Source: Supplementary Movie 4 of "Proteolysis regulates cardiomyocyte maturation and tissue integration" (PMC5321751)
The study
The authors made zebrafish mutants for asb2b, which encodes the substrate-recognising subunit of an E3 ubiquitin ligase complex, and test what it does in heart muscle cells. One approach is to make chimeric hearts by moving cells between embryos at the blastula stage.

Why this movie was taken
Asb2b mutant donor cells were transplanted to the margin of wild-type host embryos, and the living chimeric heart was filmed at 50 hours post fertilisation. Green is LIFEACT-GFP, labelling actin/myofilaments in donor (mutant) cardiomyocytes; red is LIFEACT-tdTomato, the same label in host (wild-type) cardiomyocytes. Both use the myl7 heart muscle promoter. A companion movie shows wild-type donor cells in a wild-type host. Single panel; the methods say beating hearts were filmed on a spinning disk confocal with a high-speed camera. 34 frames; printed clock 0 to 0.792 s, about 24 ms per frame. Scale bar 20 µm. The caption does not say which chamber is shown.

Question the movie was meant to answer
How does a wild-type heart containing asb2b mutant cardiomyocytes move, compared with one containing wild-type donor cells?

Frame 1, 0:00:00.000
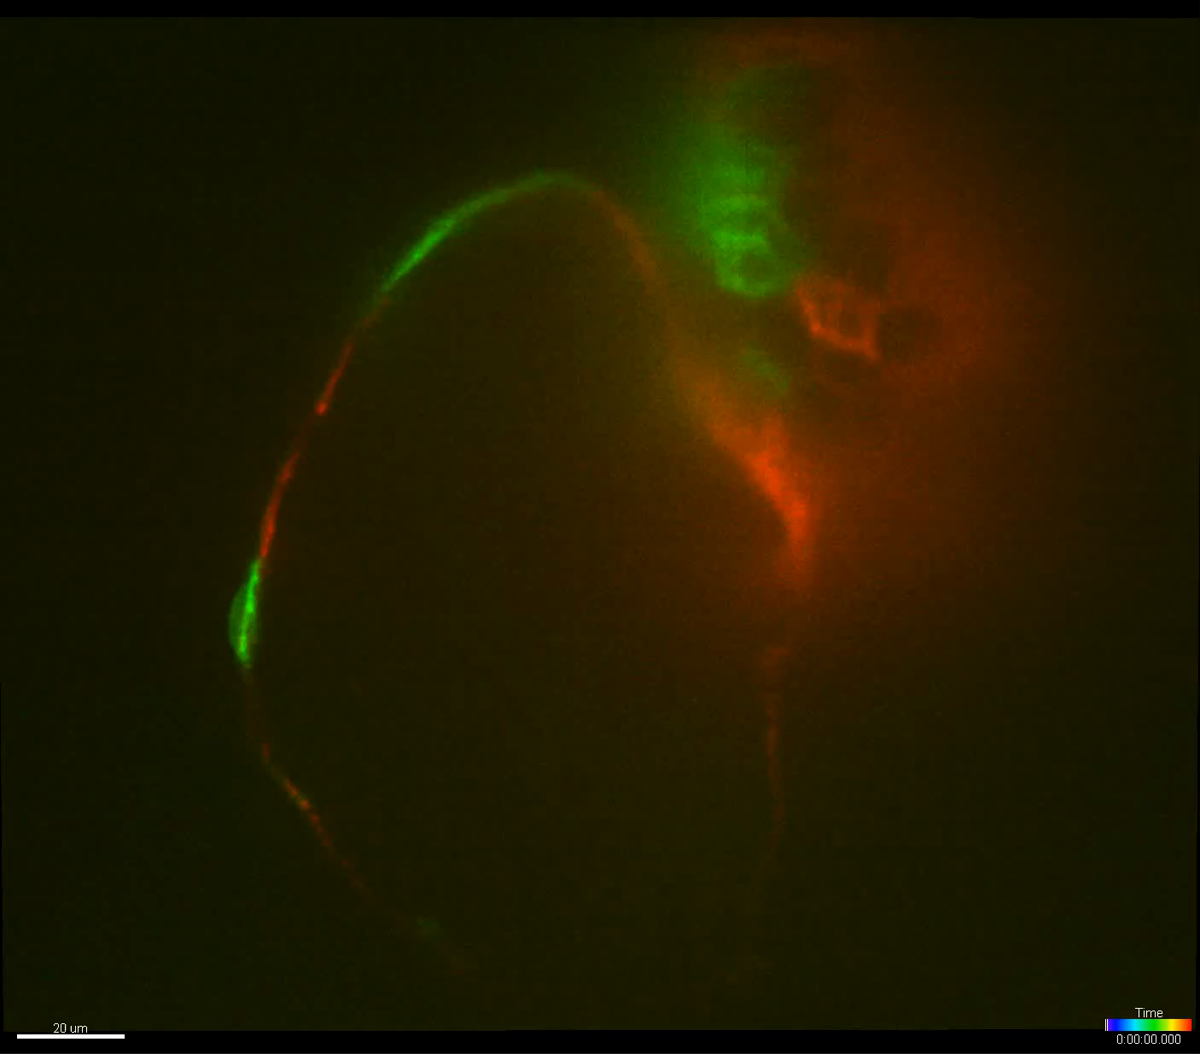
A two-day-old zebrafish heart is a tube of two chambers, each walled by a single layer of cardiomyocytes over endocardium. Electrical waves pass from cell to cell through gap junctions, and junctions anchoring the myofilaments carry force between neighbours, so the wall normally shortens as a unit and pushes blood from atrium to ventricle. Here the wall is a mosaic. ASB2 proteins mark target proteins for degradation, and in other cells these include the actin crosslinker filamin. The test is whether cardiomyocytes lacking this control can shorten, stretch and pull in step with wild-type neighbours.

The large chamber is probably the atrium, given its thin wall and the thicker myocardium beside it, likely ventricle or atrioventricular canal. Mutant cells have joined this wall: one long stretch lies over its top and a shorter cell sits in the side, both continuous with host myocardium. In the shorter cell, actin forms a dense line on the lumen side while the cell body bulges outward. Another mutant group, in the thicker tissue, shows actin outlining compact cells next to a boxy host cell. The chamber is about 100 by 145 µm, smooth and rounded, so it is probably relaxed and filled, though one frame cannot establish the beat phase.

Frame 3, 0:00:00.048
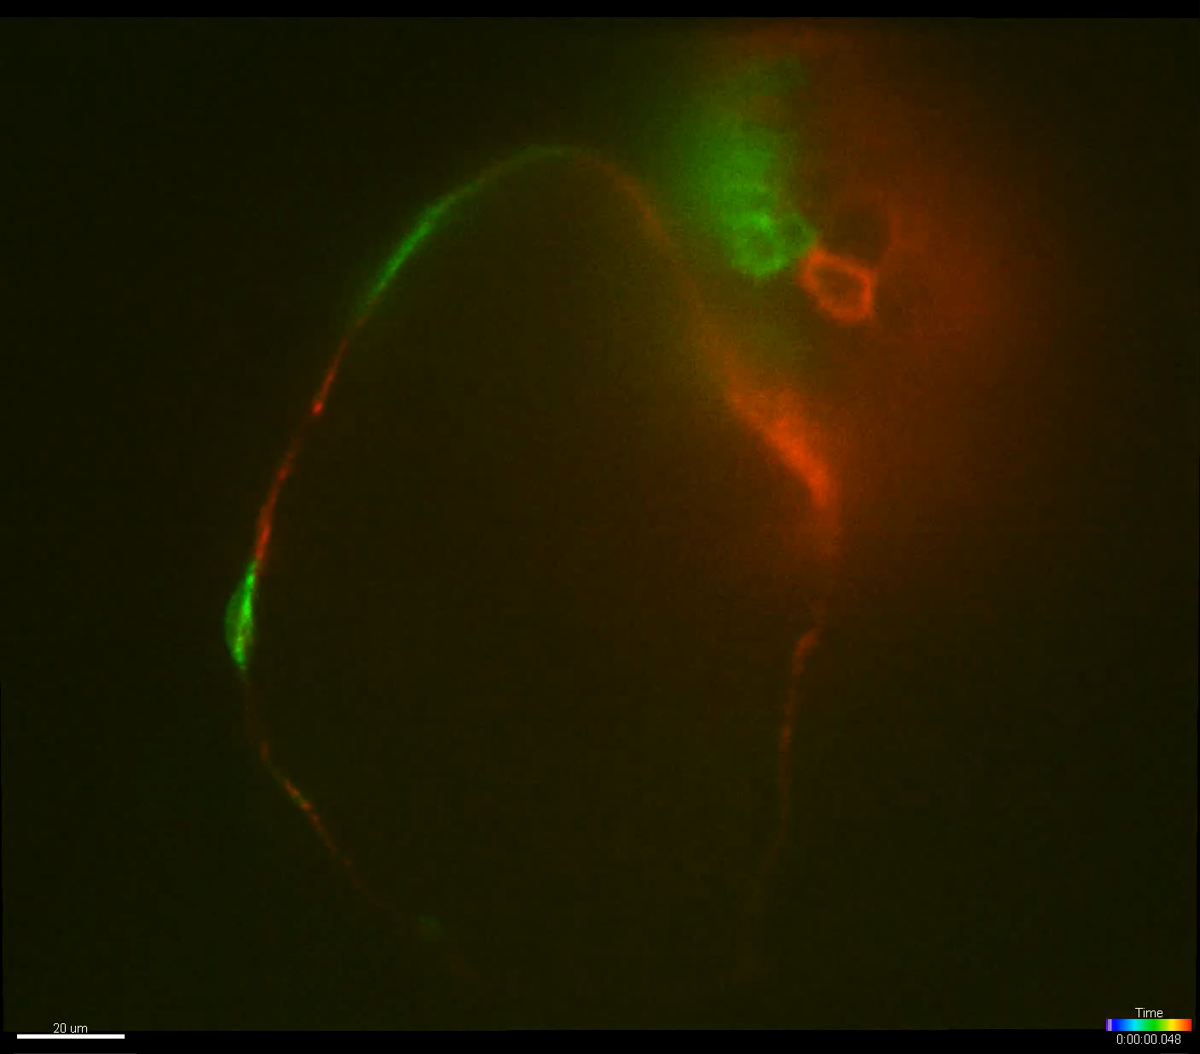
The chamber is still filling, so it was relaxed at the start but not yet full. In 48 ms its roof rises about 5 µm and its wall beside the thick myocardium moves outward by a similar amount, in both steps. The far wall, holding the short mutant cell, shifts less than 1 µm. Incoming blood probably stretches the relaxed cardiomyocytes. The thick tissue moves away from the chamber at the same time, which may mean that a contracting ventricle is also drawing the shared boundary outward, as it does in other hearts, though its beat phase is not visible here.

The mutant stretch over the roof rides outward with its host neighbours and stays joined to them, so it yields to filling without an obvious kink or lag. The short mutant cell keeps its bulge and dense actin line, with little change in length. Contraction, the harder test, has not begun in this wall. The boxy host cell's changed outline may only reflect tissue moving through focus.

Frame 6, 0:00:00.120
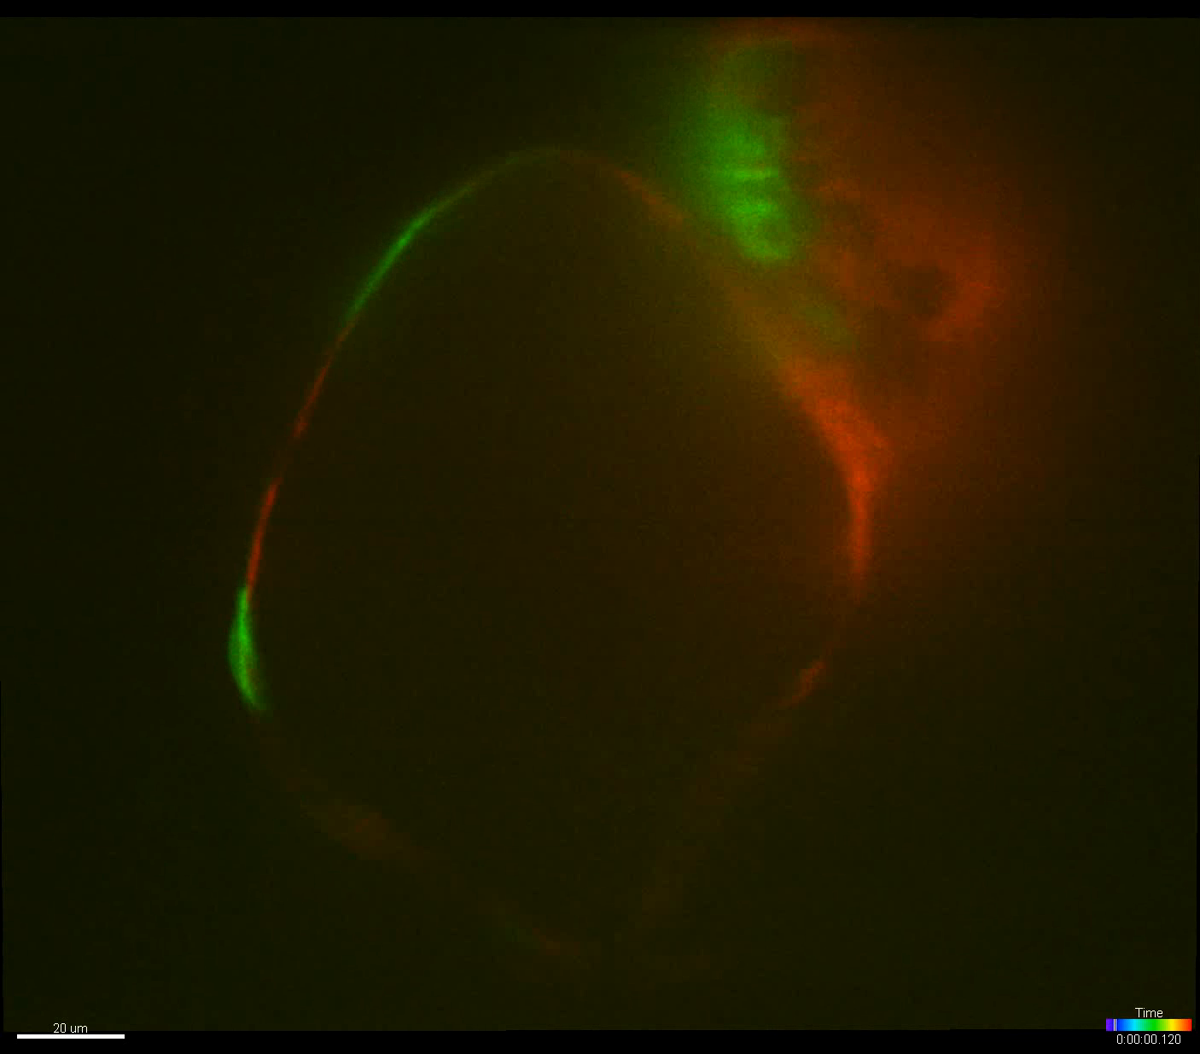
The chamber has probably begun to contract at one end, the end away from the thick myocardium. If this is the atrium, that is the inflow pole, where contraction starts in other zebrafish embryos (PMC3473062). Here the two lower walls swing inward and converge to a near-point, mostly in the last 48 ms, while the wall next to the thick myocardium still moves outward by about 6 µm. That fits an early wave pushing blood ahead of it into relaxed wall, although the blurred inflow tissue could also be tilting through focus.

The short mutant cell is drawn toward the inflow end. Its inflow-side edge travels about 8 µm and its other edge about 5 µm, so it lengthens from roughly 19 to 22 µm without losing its outward bulge. The adjoining host segment slides along without clear lengthening. The mutant cell is therefore anchored and transmits pull, but probably yields more; it also sits nearer the pull, so weakness is not yet shown. The roof mutants barely change.

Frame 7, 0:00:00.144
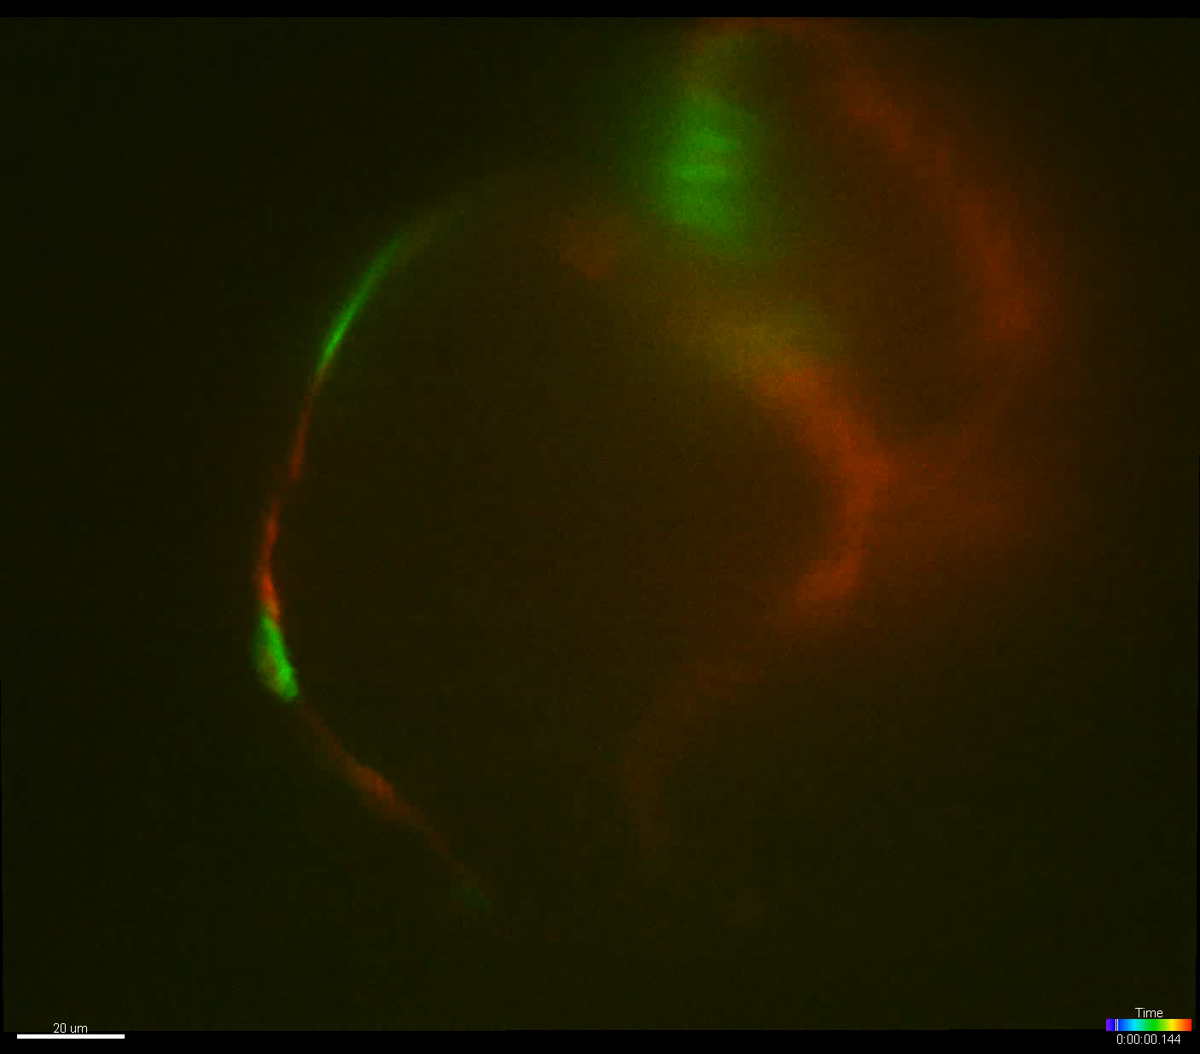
The whole chamber is now contracting while its neighbour probably fills, as expected if these are atrium and ventricle. In 24 ms the roof drops roughly 8 µm, the inflow end rises and both lower walls move inward. Beside it, host myocardium now arcs around a wide, darker space, and the mutant group on its near side moves about 8 µm toward the atrium. Blood is probably entering a relaxing ventricle, although tissue moving through focus may make the lumen seem to open more abruptly.

The short mutant cell shortens from about 22 to 16 µm and thickens, so the earlier stretch was brief and no longer suggests a cell that simply yields. The host wall between it and the roof mutants shortens less, from roughly 53 to 47 µm, and becomes wavy. Active contraction could explain the mutant cell's change, but so could recoil, compression by contracting neighbours or tilt. Both junctions with host wall hold. The roof stretch moves inward, but its blurred end prevents a fair length comparison.

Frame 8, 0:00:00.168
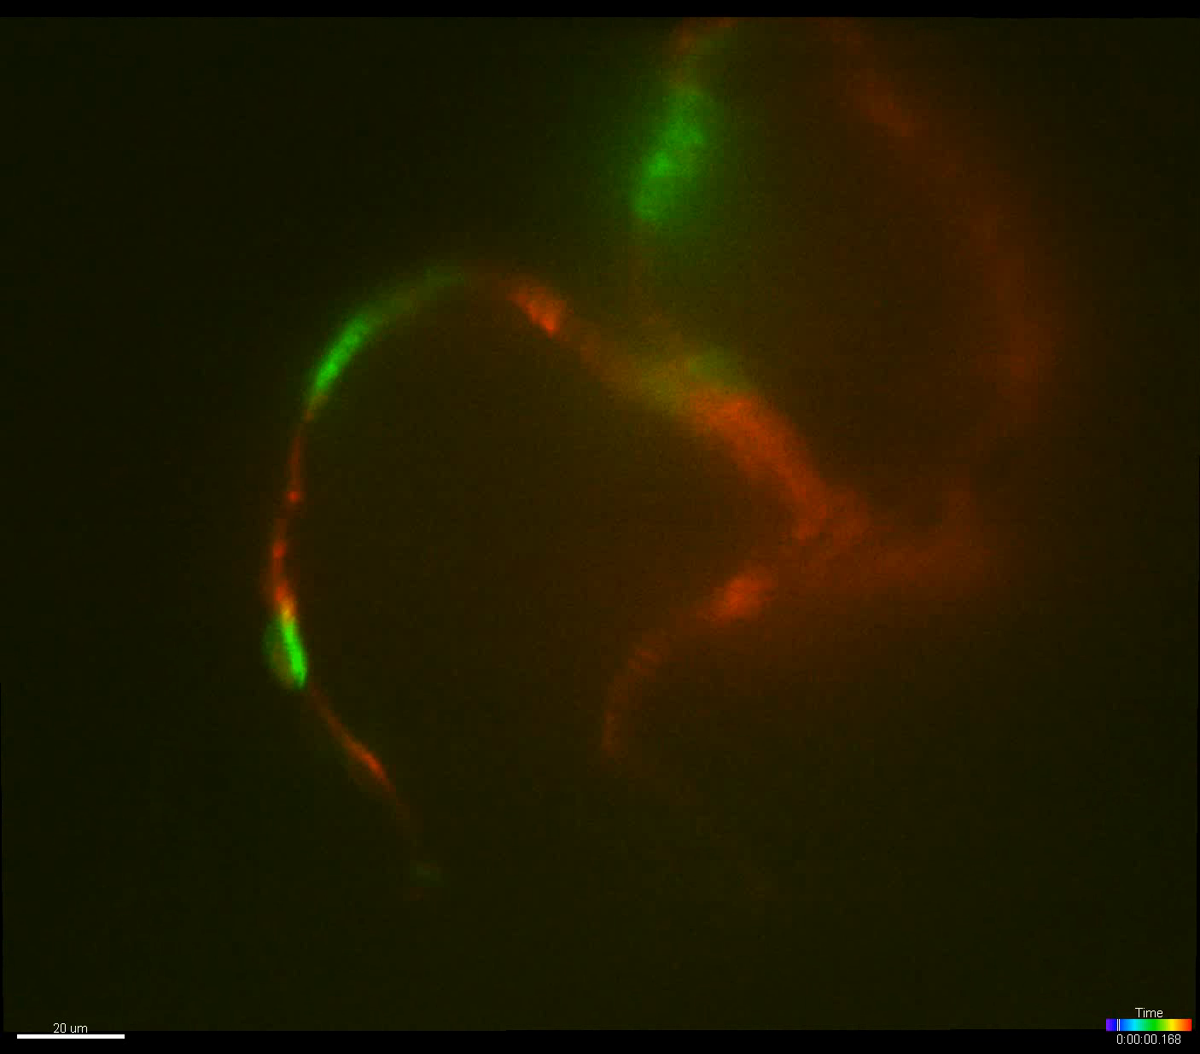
The atrial contraction has now spread through most of the wall, squeezing the chamber hard. In 24 ms the roof drops about 15 µm, nearly twice the previous step, and the wall facing the ventricle moves inward by about 10 µm. The ventricle's near wall, with its mutant group, bulges toward the atrium while its far wall holds or edges outward. This strengthens the case that the ventricle is relaxed and receiving blood, although the passage between the chambers is not visible in this plane.

The host wall between the two mutant patches shortens by about 15%, from roughly 47 to 40 µm, and its actin gathers into beads, as expected of shortening cardiomyocytes. The short mutant cell shortens by 1–2 µm, a similar fraction, and its outward bulge and dense lumen-side actin become distinct again. It may be contracting or being compressed by its neighbours. The roof mutants thicken, which fits shortening or compression, but part of that stretch is blurred. This side moves only 2–4 µm inward, including its host stretch, so mutant weakness alone does not explain it.

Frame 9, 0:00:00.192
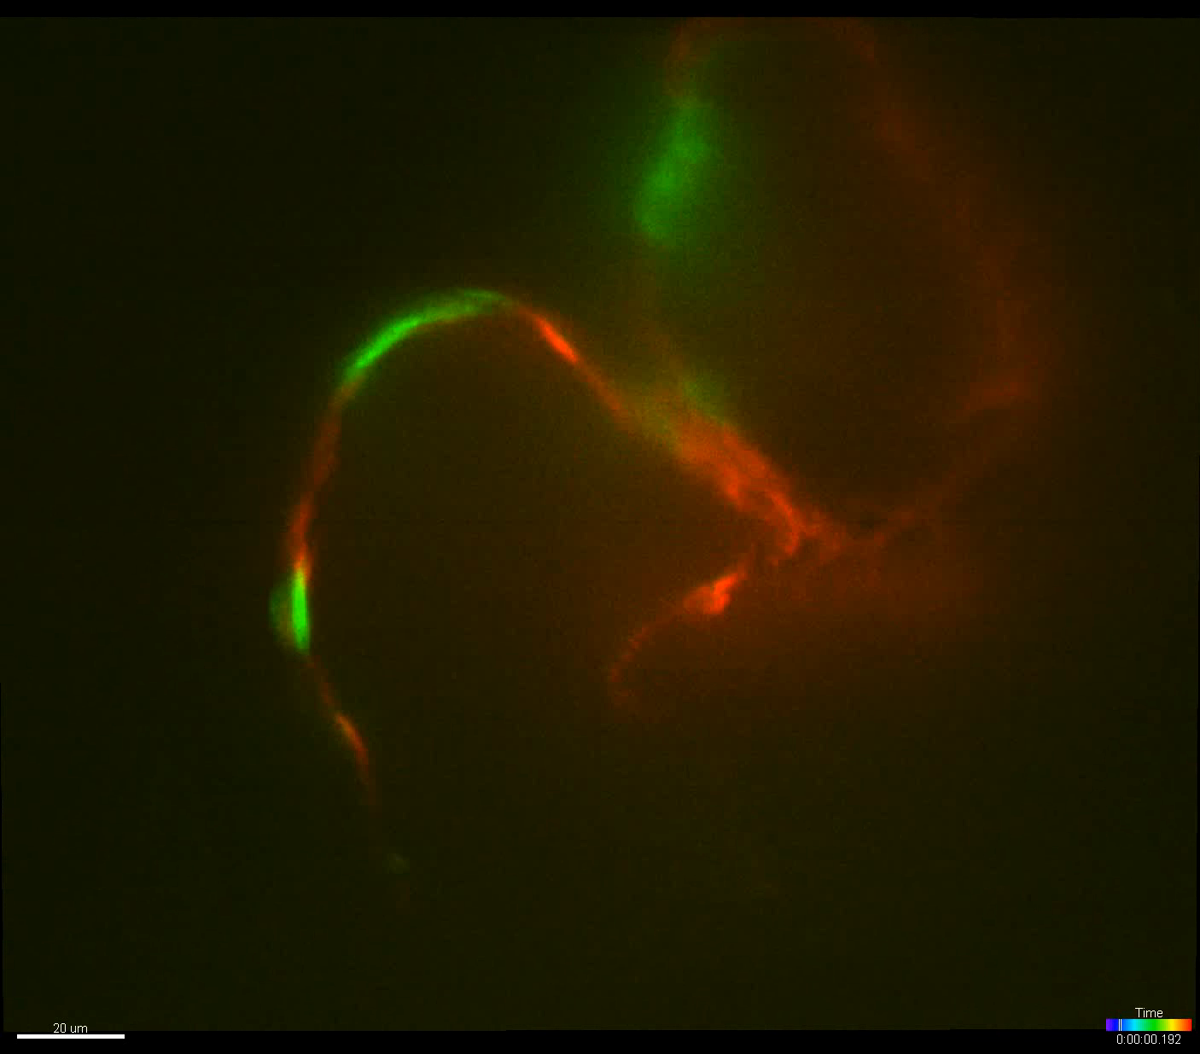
The atrium is still squeezing, but its roof is slowing: it drops about 4–5 µm in this step, against 15 µm in the last. The late shortening is now clearest toward the inflow end, where the lower wall rises about 10 µm. The ventricle's near wall has stopped advancing on the atrium; its mutant group instead slides about 3 µm toward the atrioventricular end, while most of the far wall holds. Filling of the ventricle is therefore probably near its end. Its lower wall also appears as a thin line, probably because it came into focus.

The host wall between the two mutant patches shortens further, by about 5–6 µm. The short mutant cell stays near 16 µm, or lengthens very slightly, while it is carried about 7 µm toward the roof, so its shortening has already ended while the host's continues. The roof mutants, now sharp, form a thin smooth arc of about 35–39 µm, so their earlier "thickening" was probably mostly blur. They curve outward more than the straight host wall beside them, which could mean weaker tension or just the chamber's dome shape.

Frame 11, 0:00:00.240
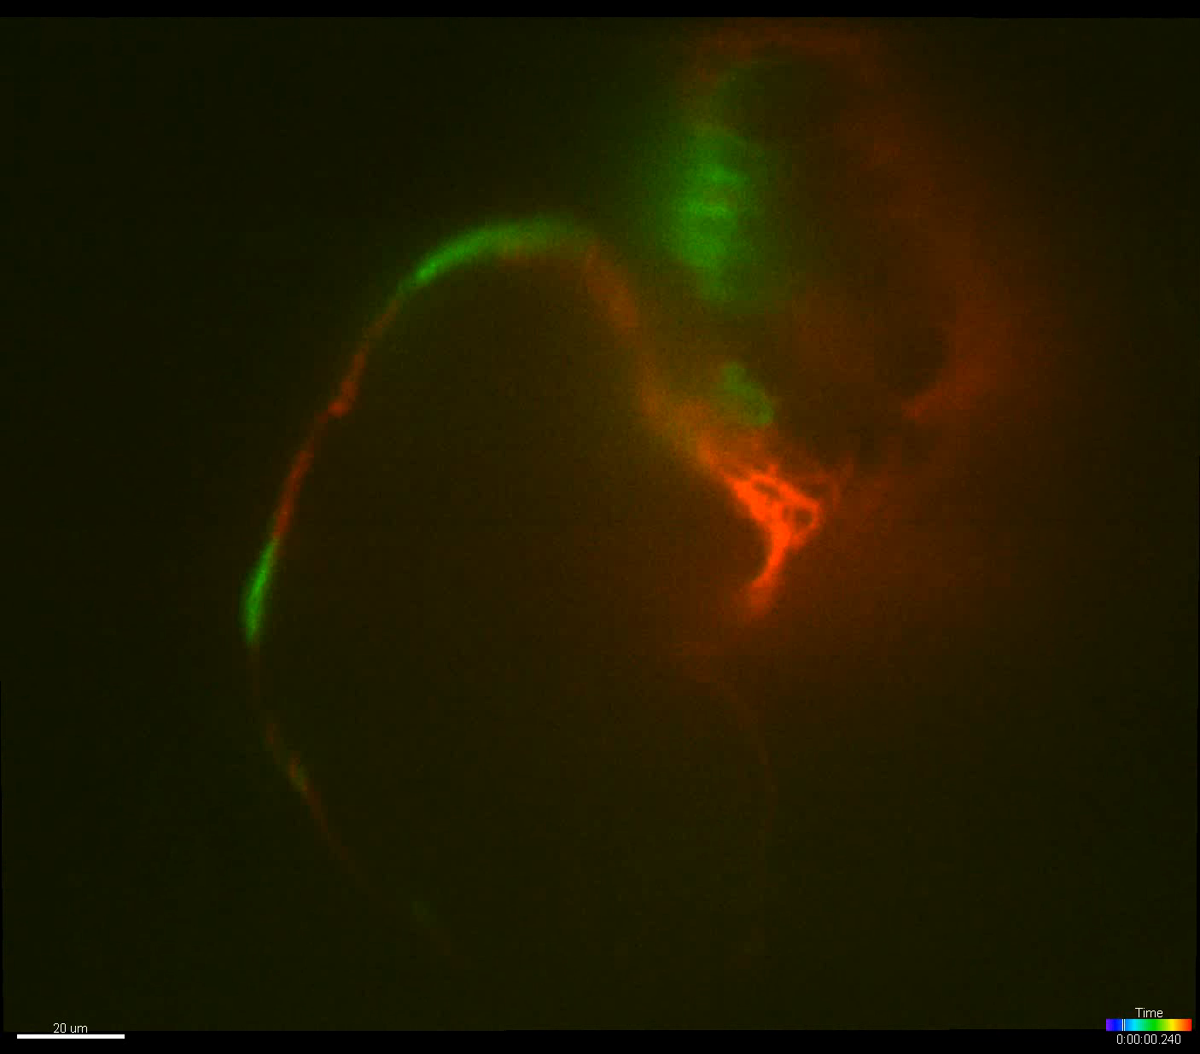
The beat has passed to the ventricle, and the atrium is relaxing and refilling. The ventricular near wall, with its mutant group, moves about 8 µm away from the atrium and toward the atrioventricular end over both steps, while the far wall comes inward by several micrometres, mainly in the first, so the lumen narrows from both sides. The atrial roof rises about 4 µm, then 9 µm, and the inflow-side walls spread apart only in the second step. The ventricle may be tugging the shared boundary outward first, as its host cells shift toward it, before much blood enters from behind.

The host wall between the mutant patches lengthens from about 33 to 37 to 52 µm, close to its length before contraction. The short mutant cell goes only from about 16 to 19 µm, its bulge flattening, but that is also close to its relaxed length: it had less shortening to undo. The roof mutants stay near 35 µm, though host actin runs under their ventricular end and blurs that limit. They may be stiffer than host muscle or relaxing later. All junctions hold under rapid stretch.

